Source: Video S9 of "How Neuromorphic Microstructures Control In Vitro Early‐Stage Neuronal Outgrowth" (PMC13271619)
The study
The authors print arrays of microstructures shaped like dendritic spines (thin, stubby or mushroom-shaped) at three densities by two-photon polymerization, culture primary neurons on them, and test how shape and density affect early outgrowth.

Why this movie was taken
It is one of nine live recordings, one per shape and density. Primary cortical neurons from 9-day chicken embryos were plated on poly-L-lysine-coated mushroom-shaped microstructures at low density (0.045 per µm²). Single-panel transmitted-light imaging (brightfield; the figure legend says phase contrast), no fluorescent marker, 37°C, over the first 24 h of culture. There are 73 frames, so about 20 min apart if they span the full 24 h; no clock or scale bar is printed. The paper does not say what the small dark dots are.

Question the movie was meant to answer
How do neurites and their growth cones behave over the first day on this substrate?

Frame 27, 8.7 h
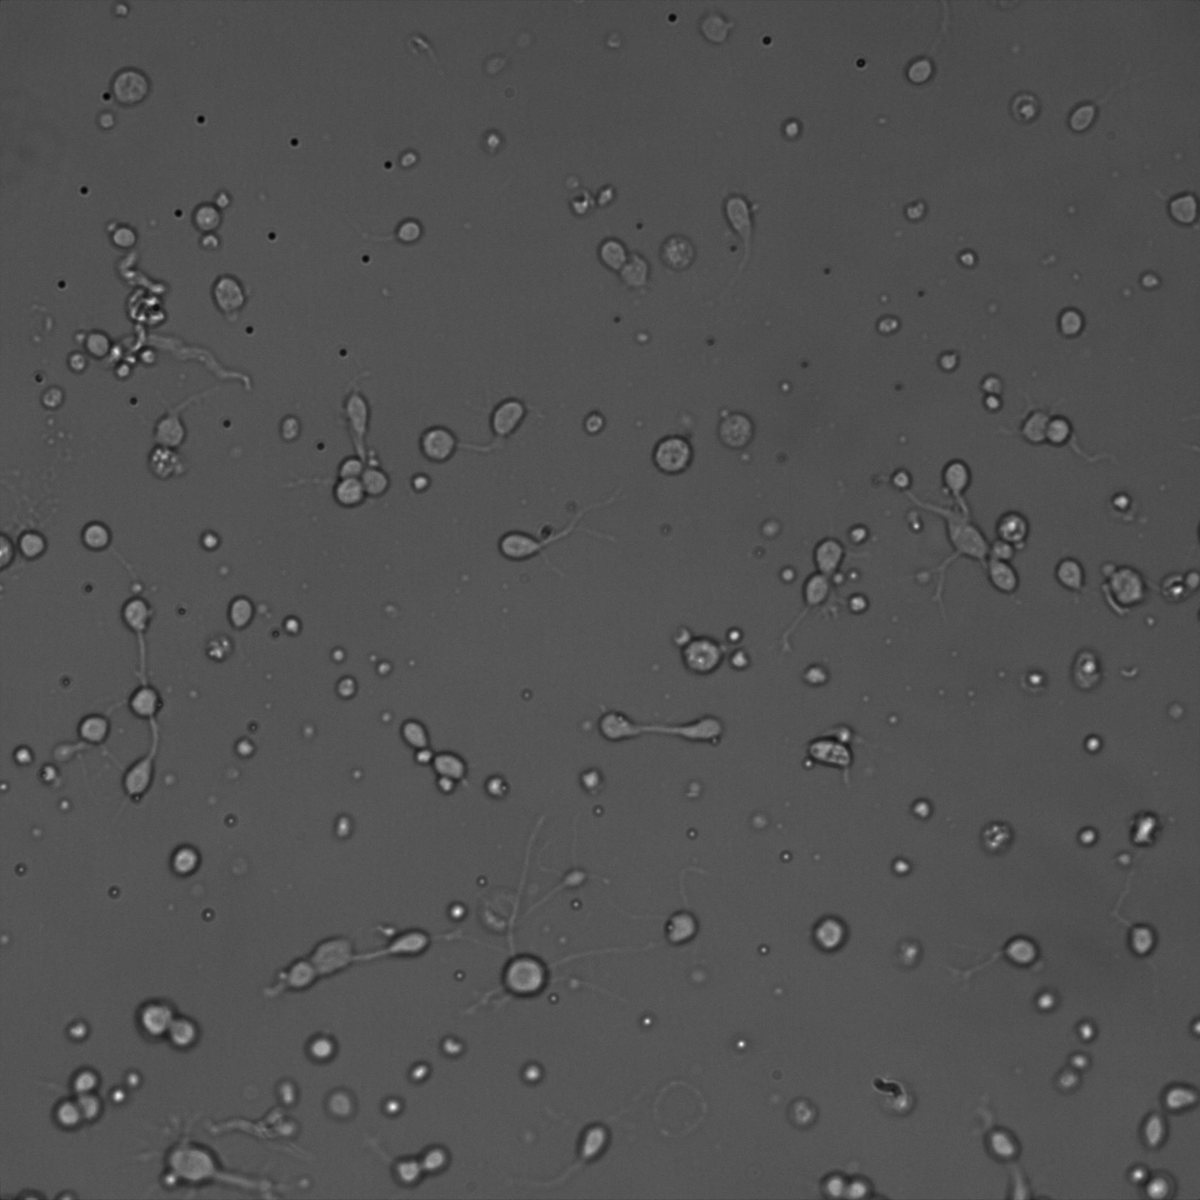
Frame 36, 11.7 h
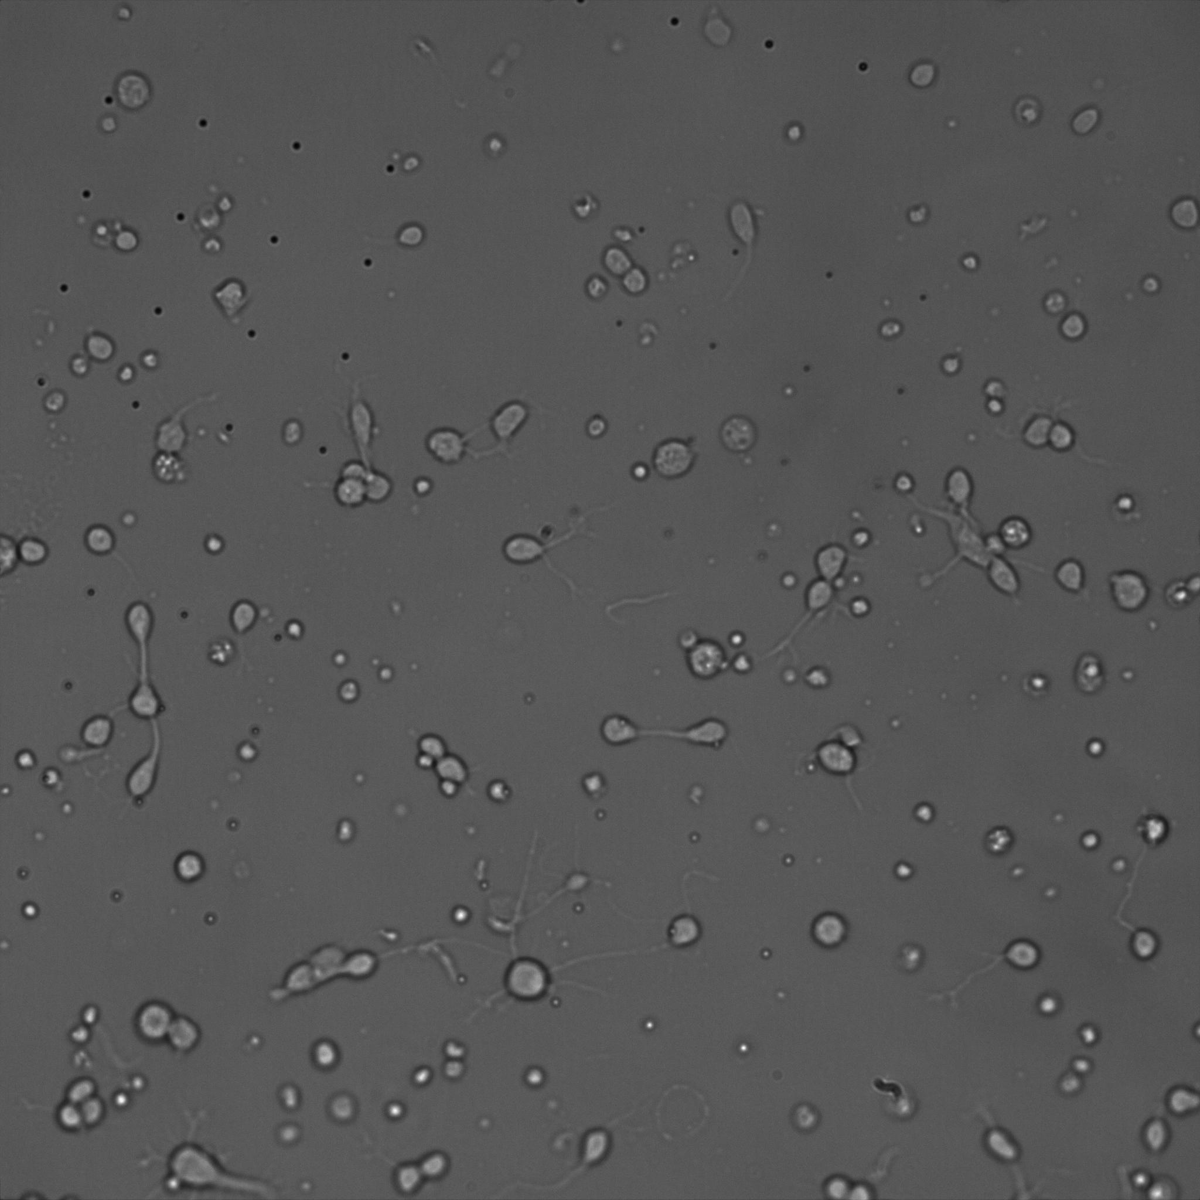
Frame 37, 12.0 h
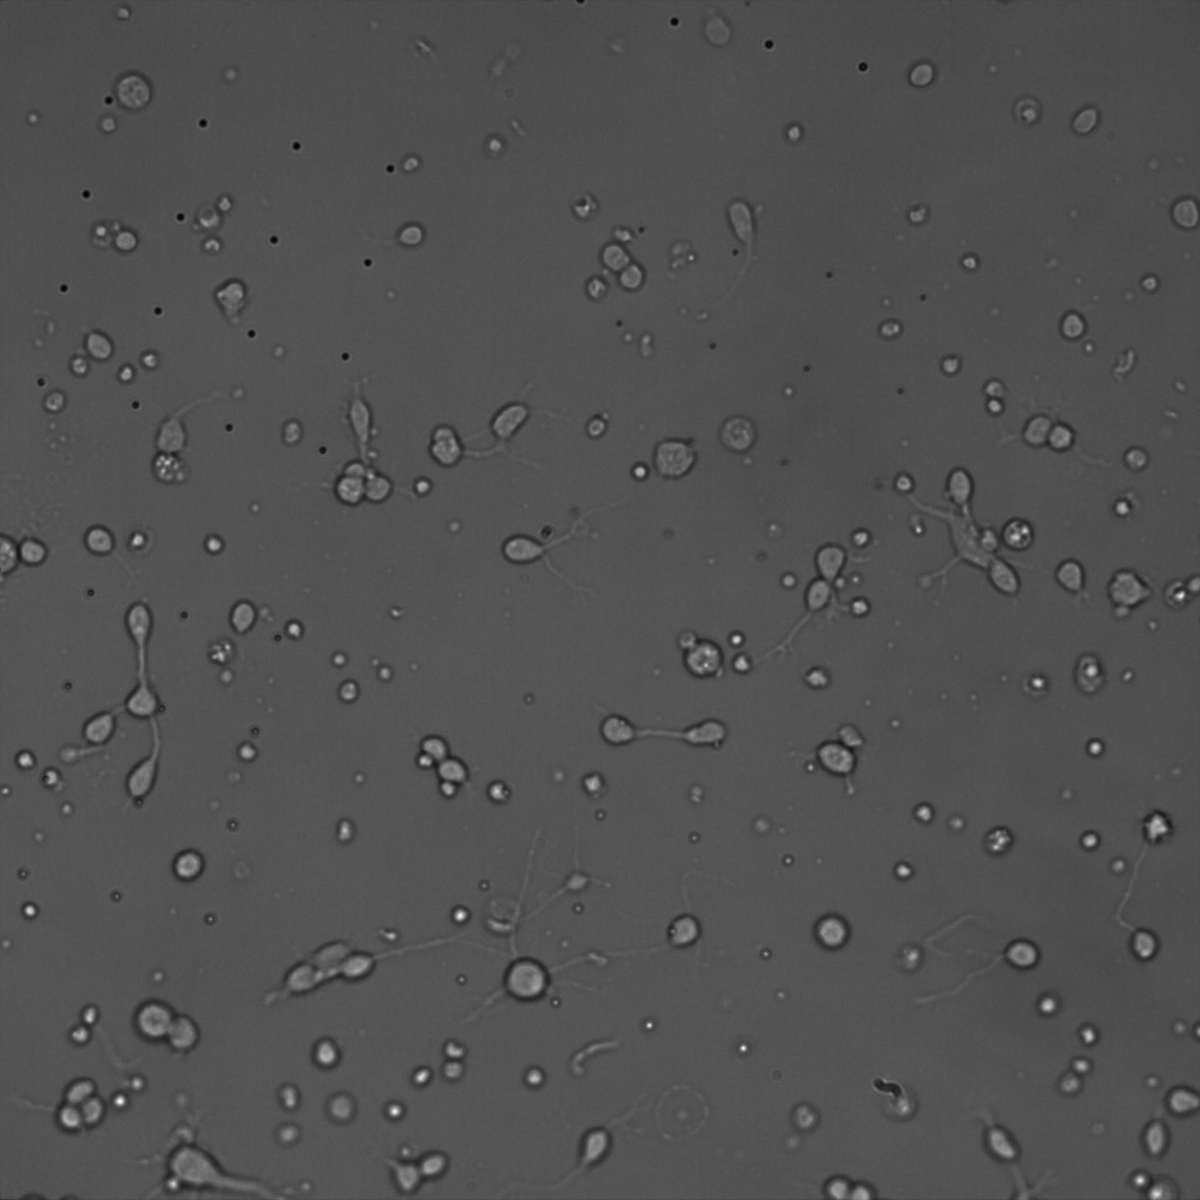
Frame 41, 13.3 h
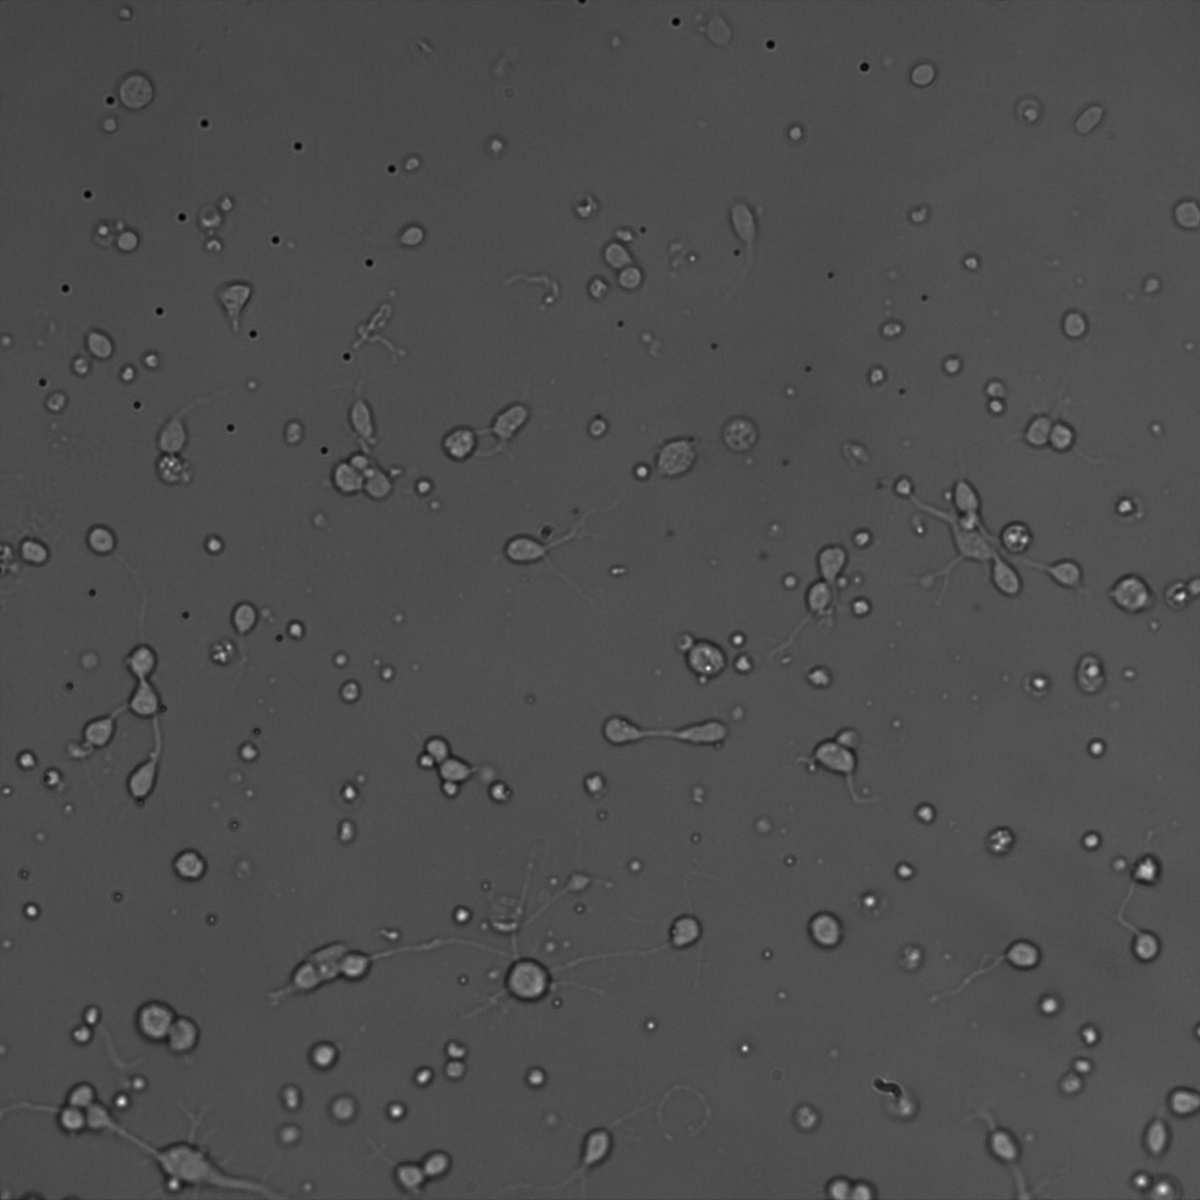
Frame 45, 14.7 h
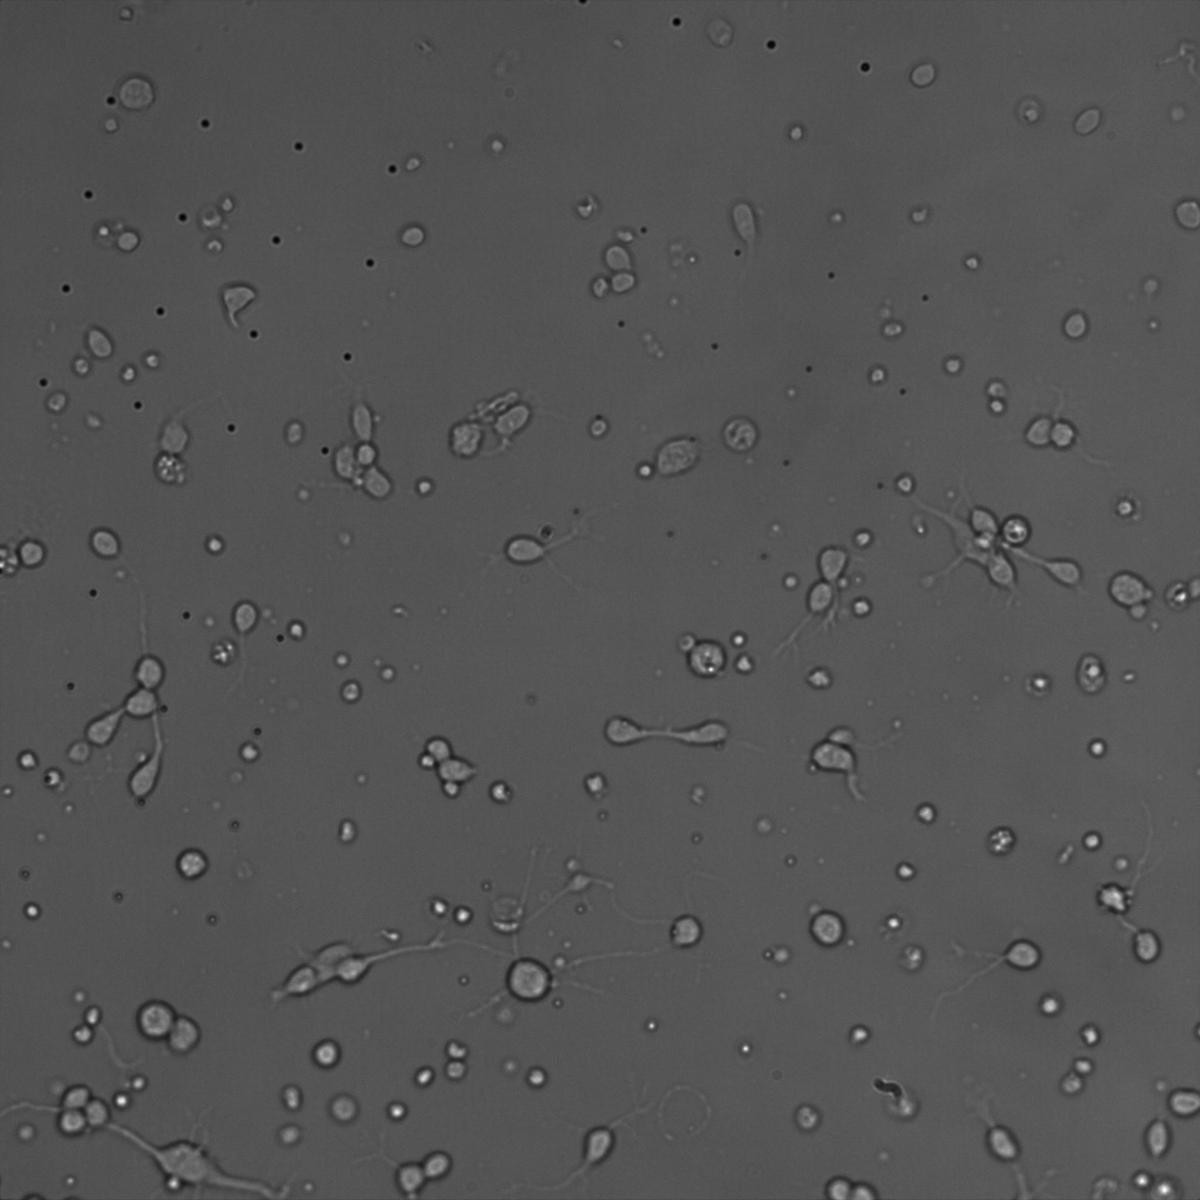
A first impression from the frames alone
A soma-sized granular body moves inward along a neurite while the strand beyond it persists. In the frames the body sits on the neuron's neurite by 8.3-9.3 h, moves two to three soma widths toward the soma between 12.3 and 15.3 h while the soma hardly moves, then stays there to 24.0 h. A straight strand is visible beyond the body from about 13.3 h, and by about 18 h a second strand also fans out from it. My notes read this as the neurite shortening between two tethers. If the far strand is the same neurite, the body instead slid along an intact process, as surface cargo coupled to rearward actin or membrane flow would, and then parked at its base. Rearward surface transport of attached particles is known in growth cones; hauling something this large to the soma would be unusual. Which process owns the strand is inferred.

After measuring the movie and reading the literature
Neurite carries a cell-sized body to its soma
In one neuron, a blebby, cell-sized body reaches the end of a thin process and over about three hours moves down it to the cell body, while the process behind it stays in place; a much smaller particle had already made the same trip.

The test that would name the cause, whether neurite or body does the work, cannot be run on this unlabelled 20-min movie. What follows is one event in one neuron.

At the right edge of the field a small oval neuron extends a bent neurite upward. A granular, blebbing body about as large as the soma sits beyond its tip, jittering without net movement, for the first 8 h. Between frames 24 and 27 it comes onto the distal neurite, remains there for about 4 h, and between frames 38 and 48 travels to the soma, where it stays. The path is 110-121 px, or 34-38 um if the dark dots are the 30-um lattice. The soma hardly moves and drift was removed. The observation is confirmed.

Two readings were offered: the neurite shortened, or the body slid along it. The neurite has a sharp kink and small wiggles that serve as landmarks. Six of six rows measured before the body crossed them have the same ridge position afterwards, within 1 px. Reeling-in would have moved or erased them. So that middle stretch (path 47-78 px) is the same neurite, intact and stationary. Farther out the earlier trace is weak or hidden, and the distal strand later fades. The second strand is not detectable in averages before frame 46, and its owner is unknown.

The first reader missed a comparison. At frames 5-20 a small bright particle ran the same route, round the kink to the soma edge, at a steady 4.8 px per frame. A faint bead moved inward at frames 31-37. In Video S6 a haloed particle also moves inward, with an incomplete track. But particles at a second neuron here hardly moved, and the cell-sized case occurred in none of five other movies, most sparsely sampled.

Surface cargo is my preferred reading: the body shares route and direction with the particle and stood still until the neurite was near. Its motion is jerky, it swings off axis by up to a radius, and it changes shape, so a live cell crawling on the neurite remains possible. Mean speeds of 0.08-0.19 um/min are slower than reported rearward flows.

The source text and Figure 2 do not report it; Figure S8 could not be displayed. The nearest opened paper, PMC9635824, shows rearward flow inside neurites that need not shorten; cell-sized external cargo is what remains new. Seconds-scale imaging with membrane and death markers, plus inert soma-sized beads, would separate hauling from crawling.

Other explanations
1. A live or blebbing cell crawling on the neurite (about 25%). For: it changes shape and small protrusions every frame, moves irregularly and stops at a soma. Against: no net movement for 8 h, no lamella or leading process seen, and an inert-looking particle made the same trip. Not excluded.
2. Neurite shortening between two tethers, the first reader's notes (about 3%). Against: fixed kink and ridge within 1 px at six of six rows.
3. The outer strand is trailed by the body or belongs to another cell (about 5%). Excluded for path 47-78 px, measured before the body crossed it. Weak evidence at 100-125 px; open beyond. The second strand is new at f46-73 and unowned.
4. Drift or medium flow with chance re-attachment (about 7%). For: debris floats through this field, and the step at f24-27 could be such a move. Against: later positions follow the bent neurite and reference objects stay put. My field-wide displacement control failed for f38-48 through poor matching (median 18.9 px) and is not used.
5. Imaging artefact: rejected; registration and neighbouring objects are steady across f38-48.

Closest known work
Nearest opened: PMC9635824 (passages). Microtubules flow to the soma in young neurites, also without retraction, at 0.53 um/min. Same: rearward movement along a neurite that keeps its length. Differs: internal photoconverted microtubules, mouse, faster, no external cargo. What is left as new is one cell-sized external body travelling to the soma on an intact neurite.
PMC11142150 (passages): beads outside axons move with the cytoskeleton, forward in the distal axon and rearward in the growth cone. Same: surface objects follow flow. Differs: opposite direction in the shaft.
PMC3312890 (passages): neurons first touch free-floating dead cells with axons, then by soma; 21 of 26 died. Same: axon contact followed by corpse-soma contact. Differs: injured mixed culture; the passages read attribute gathering to astrocytes. Here the neuron still looks intact at f73.
Not opened, abstract start only: PMC5299216, a polylysine bead moving rearward on a fibroblast lamellipodium; PMC2518865, virus particles moving along thin cell protrusions.
Bray 1970, PMC283002, surface movements of growing single neurons, is a likely precedent but was not in the open collection; content unchecked.

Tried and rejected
Neurite shortening: tested by ridge position and kink, rejected. Second strand as a pre-existing branch: not found in averages before f46, only brief sprouts by eye. Automated track of the S6 particle: failed after f66 because the soma edge won, so that case is by eye. Field-wide displacement control across f38-48: unreliable matching, discarded. Texture-based body tracking at f44 disagrees with segmentation by about 9 px, taken as the position error. Other soma-sized cases in five movies: by eye only, none recognised. Particles on a second neuron of this movie: no clear inward movement. Ten literature searches showed no title or abstract reporting a cell-sized body carried along a neurite; the search covers only open papers.

